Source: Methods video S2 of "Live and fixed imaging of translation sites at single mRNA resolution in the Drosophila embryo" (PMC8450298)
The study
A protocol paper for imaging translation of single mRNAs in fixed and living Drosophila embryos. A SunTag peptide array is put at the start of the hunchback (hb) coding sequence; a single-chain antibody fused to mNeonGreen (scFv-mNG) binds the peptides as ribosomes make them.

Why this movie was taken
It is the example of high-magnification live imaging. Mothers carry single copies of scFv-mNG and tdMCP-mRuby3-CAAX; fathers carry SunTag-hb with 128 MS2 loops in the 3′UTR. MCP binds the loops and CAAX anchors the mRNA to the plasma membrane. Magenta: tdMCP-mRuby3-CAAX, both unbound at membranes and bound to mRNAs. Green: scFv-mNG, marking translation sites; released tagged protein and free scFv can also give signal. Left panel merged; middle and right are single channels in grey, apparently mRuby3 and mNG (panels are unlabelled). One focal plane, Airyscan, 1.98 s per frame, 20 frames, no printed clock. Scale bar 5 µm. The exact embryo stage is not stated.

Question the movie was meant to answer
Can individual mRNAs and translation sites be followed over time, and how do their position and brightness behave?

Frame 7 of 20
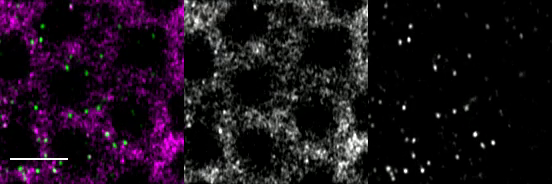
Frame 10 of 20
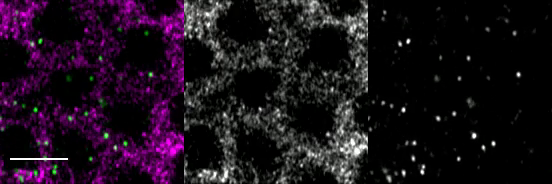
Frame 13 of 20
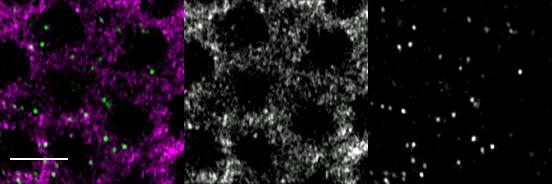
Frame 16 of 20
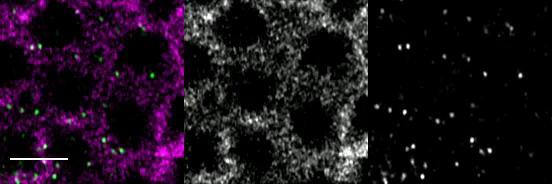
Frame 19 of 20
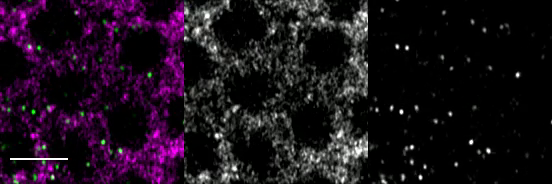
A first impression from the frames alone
RNA label and translation signal seem inversely matched: the best two-label mRNA is weak in mNG, while the brightest mNG sites lack compact mRuby3. Seen: the most persistent mRuby3+mNG pair (frames 7-9 and 11-20) has weak mNG. The outer trio members and the site beside the upper-right nucleus are among the brightest mNG sites in nearly every frame, yet rarely show mRuby3 above the local texture. Known: SunTag is at the start of the coding sequence and the MS2 loops are in the 3′UTR, so one intact translating mRNA should carry both labels. Inference: (a) MCP-bound, membrane-held mRNAs are translated less; (b) heavily loaded mRNAs bind less MCP or hold their 3′ end outside the thin focal plane; (c) the brightest mNG spots are clusters of released SunTag protein. A selection effect is a serious alternative, because only unusually bright mRuby3 spots rise above the unbound reporter. If real, the tether or loops would bias the translation being measured.

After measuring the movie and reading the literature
RNA label does not track translation brightness
In one fly embryo movie in which messenger RNAs glow magenta and their newly made protein glows green, a few hand-picked spots look oppositely matched, but across all 41 followed spots the two brightnesses are unrelated, and most spots, bright or dim, show little RNA label.

An mRNA under translation should carry two colours here: magenta reporter on loops behind the coding sequence and green antibody on the growing protein. The first reader saw one strongly magenta site that was weakly green and several very green sites with little magenta, and asked whether the tether or loops lower translation. The tests that would settle that cause, smFISH, z-stacks, puromycin or embryos without the tether, cannot be run on this movie, and the only other movie has no RNA label.

The named examples are partly right. The site beside the upper-left nucleus has strong compact RNA label (z 8.8), but its green is 29th of 41, below median rather than very weak. The outer trio sites and the site by the upper-right nucleus have five- to six-fold less label; it is above control in three of three, significantly in one.

The rule drawn from them is not there. Across 41 tracks, green brightness and RNA label are unrelated (rho -0.03, interval -0.34 to 0.32). Clear RNA label appears in nine of 41: three of 14 dim, two of 14 middle and four of 13 bright sites. A fall of 60 grey levels would have been found in 99% of trials, but a fall of 20 in only 39%, so a weak relation remains possible. Within the nine labelled tracks alone the trend is negative but not significant (rho -0.42, p 0.26).

Why label is low at most sites is untested. My first idea, that label shows only in dark surroundings, failed (p 0.54), and noise cannot hide a strong label: with 40 grey levels everywhere, 91% of sites would have passed. Six of 41 tracks show magenta fluctuation beyond their controls, three of them with steady green; one went from 216 to 5 to 146 while green stayed at 130-177. Changing depth relative to the single plane, incomplete labelling and aggregates all remain possible.

The source paper does not plot the two intensities. Its Figure 7D arrows the trio as translation sites, and its text says single mRNAs are harder to keep in focus and that tethering or loops might alter regulation. The nearest paper, Vinter 2021, already reports bright green puncta without mRNA, live and fixed. A worm study with a membrane tether saw the same and suggested poor RNA detection. What is left is a null result in one movie: the inverse match is a contrast of chosen examples.

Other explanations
(a) Tethered, MCP-bound mRNAs are translated less: about 4%. For: rho -0.42 in the 9 labelled tracks (p 0.26). Against: no relation over 41; two sites strong in both colours. The needed test, mNG per mRNA with and without tdMCP-CAAX, cannot be run. Vinter 2021 reports an unchanged translation profile with 128 loops in fixed embryos (text read, Fig. S4 not viewed); this tests loops, not tether.
(b) Heavily loaded mRNAs bind less MCP or put the 3' end off-plane because of load: about 4%. Against: z>2 in 4/13 bright and 3/14 dim sites.
(c) Bright mNG-only spots are aggregates or protein clusters, as the cause of the inverse impression: about 5%. Some such spots may well be present: two bright tracks, (36,110) and (39,43), mNG about 198, have no excess mRuby3, and the parent study reports a low proportion of strong mNG signals without mRNA, likely scFv aggregates. Against for the named sites: small positive label in 3 of 3, and the authors arrow the trio as translation sites. Puromycin or smFISH test not possible.
(d) Display or clipping: about 2%. Frame means are flat (mRuby3 38.1-38.4, mNG 3.21-3.28), suggesting normalisation or bleach correction. Clipping compresses the top mNG ranks; excluding mNG>=170 still gives rho -0.10, p 0.60.

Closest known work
PMC8077512 (Vinter 2021; passages opened), the nearest: same reporter and tether. Reports bright NG puncta not colocalised with mRNA live (Fig. S5C) and fixed (Fig. S5D), and a bright mRuby3 spot left when translation ends (Fig. 6G). Same: mNG without RNA label, RNA label without mNG. Differs: no intensity-intensity relation in the passages read; supplementary figures not viewed. Left as new here: only the null correlation over 41 tracks.
PMC12148021 (C. elegans erm-1 SunTag, PP7 membrane tether; passages opened): translation spots not overlapping tethered mRNA, attributed to low mRNA detection or low coat-protein level; spots brighter at the nuclear pore than in cytoplasm or at the membrane. Differs in organism, loops and tether.
PMC8450298 (source; opened): caveats and still.
PMC9187665, PMC6610143, PMC13090027: search hits only, not opened.

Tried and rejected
Three background corrections gave rho between -0.05 and +0.04. My own idea that labelled sites are those in dark surroundings failed (p 0.54 and 0.40) and is withdrawn, as is the claim that noise alone hides the label. Pooling mNG+ mRuby3 maxima gave rho +0.13, but frames of one site are not independent, so its p is not used. Of the 50 strongest mRuby3 maxima 30% have mNG, against 5% at shifted positions; 70% have none, so a bright magenta spot is not by itself an mRNA being translated. A steady mRuby3 loss at (90,156) became fluctuation when followed to frame 20 (216 to 5 to 146, mNG 130-177; trend p 0.08). Within-track mNG-mRuby3 correlation: median 0.03, negative in 16 of 41. Bleed-through is unlikely: 2 of 2 nuclear mNG tracks, (144,32) and (146,32), have negative mRuby3 excess. I first mistook the site at (31,43) for the reader's pair. Tracks are not all independent sites: two near (90,160) are probably one.

